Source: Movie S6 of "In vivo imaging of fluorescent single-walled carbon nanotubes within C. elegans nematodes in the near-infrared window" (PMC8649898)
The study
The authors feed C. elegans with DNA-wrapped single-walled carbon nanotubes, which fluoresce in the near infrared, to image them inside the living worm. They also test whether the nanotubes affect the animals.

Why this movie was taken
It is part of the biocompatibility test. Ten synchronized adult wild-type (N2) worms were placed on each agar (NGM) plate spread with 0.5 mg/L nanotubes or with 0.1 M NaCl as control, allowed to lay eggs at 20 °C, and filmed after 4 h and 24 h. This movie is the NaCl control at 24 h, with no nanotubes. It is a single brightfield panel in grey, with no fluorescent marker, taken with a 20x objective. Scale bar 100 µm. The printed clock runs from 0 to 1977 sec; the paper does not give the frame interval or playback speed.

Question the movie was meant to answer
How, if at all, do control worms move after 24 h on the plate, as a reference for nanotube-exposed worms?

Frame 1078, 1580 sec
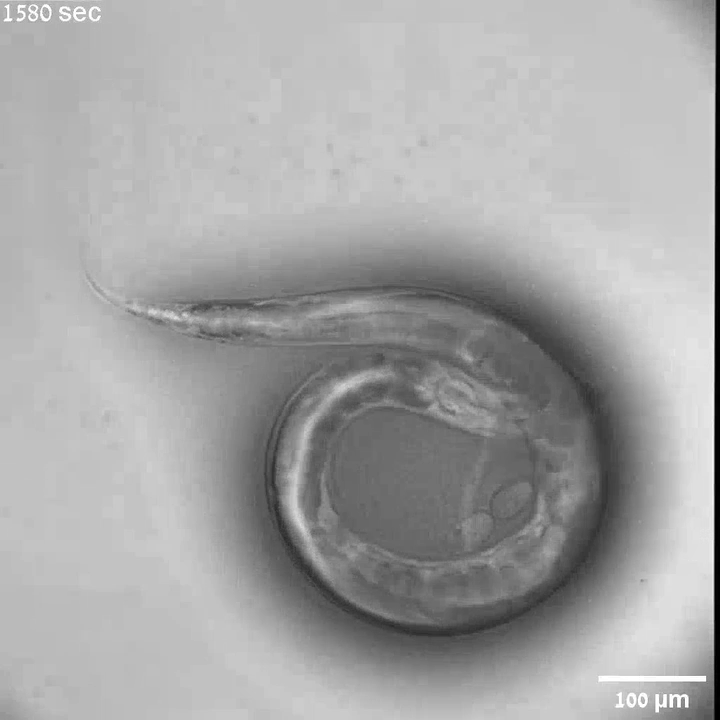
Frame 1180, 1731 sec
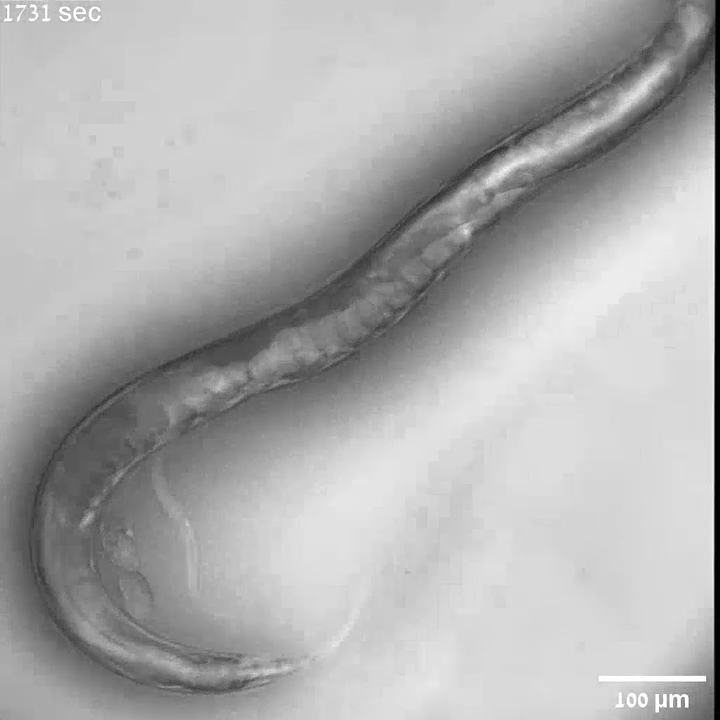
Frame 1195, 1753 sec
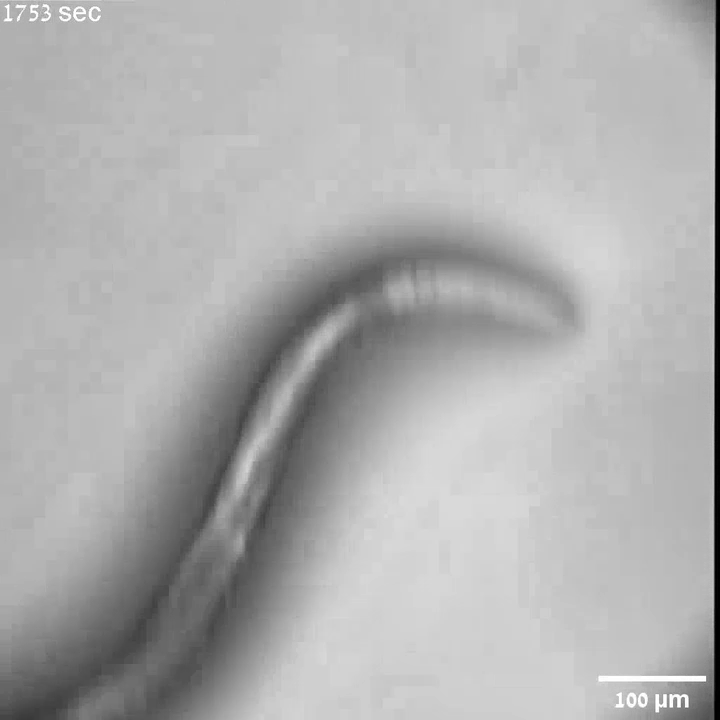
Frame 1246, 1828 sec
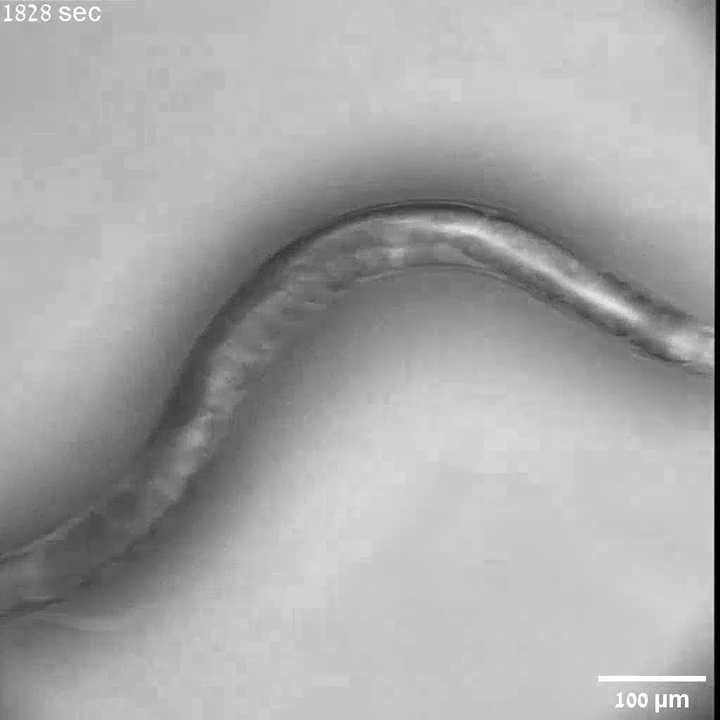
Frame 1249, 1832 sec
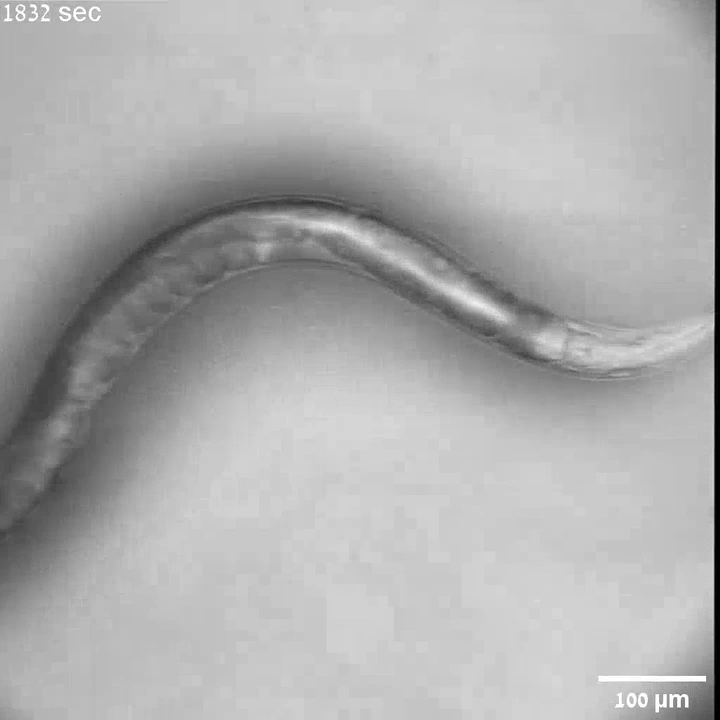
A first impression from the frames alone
A liquid film appears to fill the closed loop, and may help hold the coil shut. Seen: the enclosed area is evenly darker than the surrounding agar at 1466, 1580, 1637 and 1696 s, with eggs and a slender body sharply outlined in it. By 1731 s, with the loop wide open, only the hollow beside the mid-body is still dark and the open side is bright. Known: worms on agar are wrapped in a water film whose surface tension presses on them and draws nearby surfaces together. Inference: a meniscus spans the loop, so part of the coil's persistence may be capillary rather than sustained ventral muscle drive. This would add a mechanical term to omega-turn duration that depends on plate wetness, a confound when comparing control and nanotube plates.

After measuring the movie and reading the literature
Dark worm loops: likely water, hold untested
In one control worm the space inside 3 of 3 closed loops looks dark, probably because water spans it, but two loops opened within about half a minute on the movie clock and the third was actively re-coiled, so nothing here shows that water holds a loop shut.

A nematode on agar is wrapped in a thin coat of water whose surface tension presses it down (PMC2430527). The first reader saw the space inside a curled worm turn dark, and suggested that water filled it and helped keep the coil shut.

The dark interior is real in 3 of 3 closed loops of this one worm. In the longest, the centre falls from 0.75 to 0.50 of the agar level and returns to 0.95 on opening. It starts graded and becomes nearly even as the loop shrinks.

Whether it means water spanning the loop is an inference. I fitted the shadow outside the worm and predicted the inside by overlap alone. The centre was darker than predicted in 4 of 4 frames with enough depth, clearly in only 2. Against a simple excess of darkness, pixels near the wall were lighter than predicted in 6 of 6 frames, and so was the small late loop. The consistent feature is a flatter profile than overlap gives, as a merged liquid surface would produce. Inside a loop with its mouth ajar, brightness also stays low where open flanks have recovered. I favour a water bridge at about 0.7.

The holding role is untested: wetness, force and muscle activity were not measured. What the movie offers speaks mildly against it as the main cause. Two dark loops opened in about 26-31 clock seconds. The third spans about 274 s, but it is not a still hold. Part is out of view, head and hind body separate, and the head dives back in, crosses the body and leaves on the other side. Split there, it gives two episodes of about 114 and 133 s. Renewed coiling is the simpler account (about 0.65). But only the early part of that loop matches the others in size and darkness; later it is smaller and darker than they ever were, so a late capillary effect remains possible.

Loops in the two other movies that had them, S3 and S5, have bright or slightly dim centres. Wetness and focus differed, so these are weak controls. Printed clocks differ eighteen-fold between movies of equal frame count, so absolute times need caution.

The source paper reports only similar mobility. Water attachment between C. elegans, strong enough to oppose muscle, is already published (PMC6379388). What is left as new is a probable water pool inside one worm's own loop, with no demonstrated effect on turning.

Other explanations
1. Overlap of ordinary side shadows without a continuous bridge: about 0.25. For: frame 976 within error, 217 marginal, late small loop no darker than predicted. Against: frames 88 and 1000; the flat profile in 6 of 6.

2. Focus or illumination drift: about 0.05. For: S3, in a different-looking optical setting, has bright centres. Against: agar mode stays at 196-214 grey across the measured closed frames while the enclosed area darkens.

3. Capillary hold as main cause of loop duration: about 0.12. For: worm-worm water attachment can oppose muscle (PMC6379388); late loop 3 is the darkest and tightest. Against: 2 of 3 dark loops opened in about 26-31 clock seconds; in loop 3 head and body parted while the mouth was still dark (127 v 202 grey); S3 and S5 loops form without a dark centre. N is 3 loops of one worm.

4. Sustained static ventral contraction: about 0.2. Against: posture changes repeatedly. Muscle activity was not recorded.

5. Clock error: S3 and S4 print 80 ms per frame; S2, S5, S6 and S8 about 1.47 s, all with 1349 frames; the paper gives no interval in the passages read. Absolute seconds are uncertain; ratios within S6 hold if the interval is constant.

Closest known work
Nearest: PMC6379388 (opened in passages). C. elegans attach on collision through surface tension of the water around them, strongly enough to oppose muscle, and more strongly at higher humidity. Same: water attracting worm bodies. Differs: between animals, not within one worm's loop, no omega-turn timing. It cites Gart, Vella and Jung 2011 (not opened).
PMC2430527 (passages): a thin water layer presses worms to agar and limits sideways motion; no loops.
PMC5030097 (passages): omega and larger delta turns with self-crossing; no capillary term in the passages read.
PMC11057871 (keyword search) models omega turns, and PMC13518797 (keyword search) studies surface mechanics; neither matched the film or surface-tension words searched.
Left as new: only the sight of a probable water pool inside one worm's own loop, with eggs and a larva; no effect on timing is shown.

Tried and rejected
Corrected on re-checking: (a) my claim that all three loops were equally dark at matched size holds only for early loop 3; (b) 'nine-fold' duration treated loop 3 as one closure, whereas it parts at 1057-1063; (c) side-shadow overlap is not ruled out in every frame: beyond fit error in 2 of 4 deep frames. Darkness follows loop area only roughly (frame 88 at 28,500 um2: 0.69; frame 97 at 31,300 um2: 0.67). Splices or freezes: none in kept frames. Nanotube versus control comparison: not possible with one loop episode per movie and different optics. Searches returned no report of a capillary loop in one worm; they match words in open titles and abstracts only.

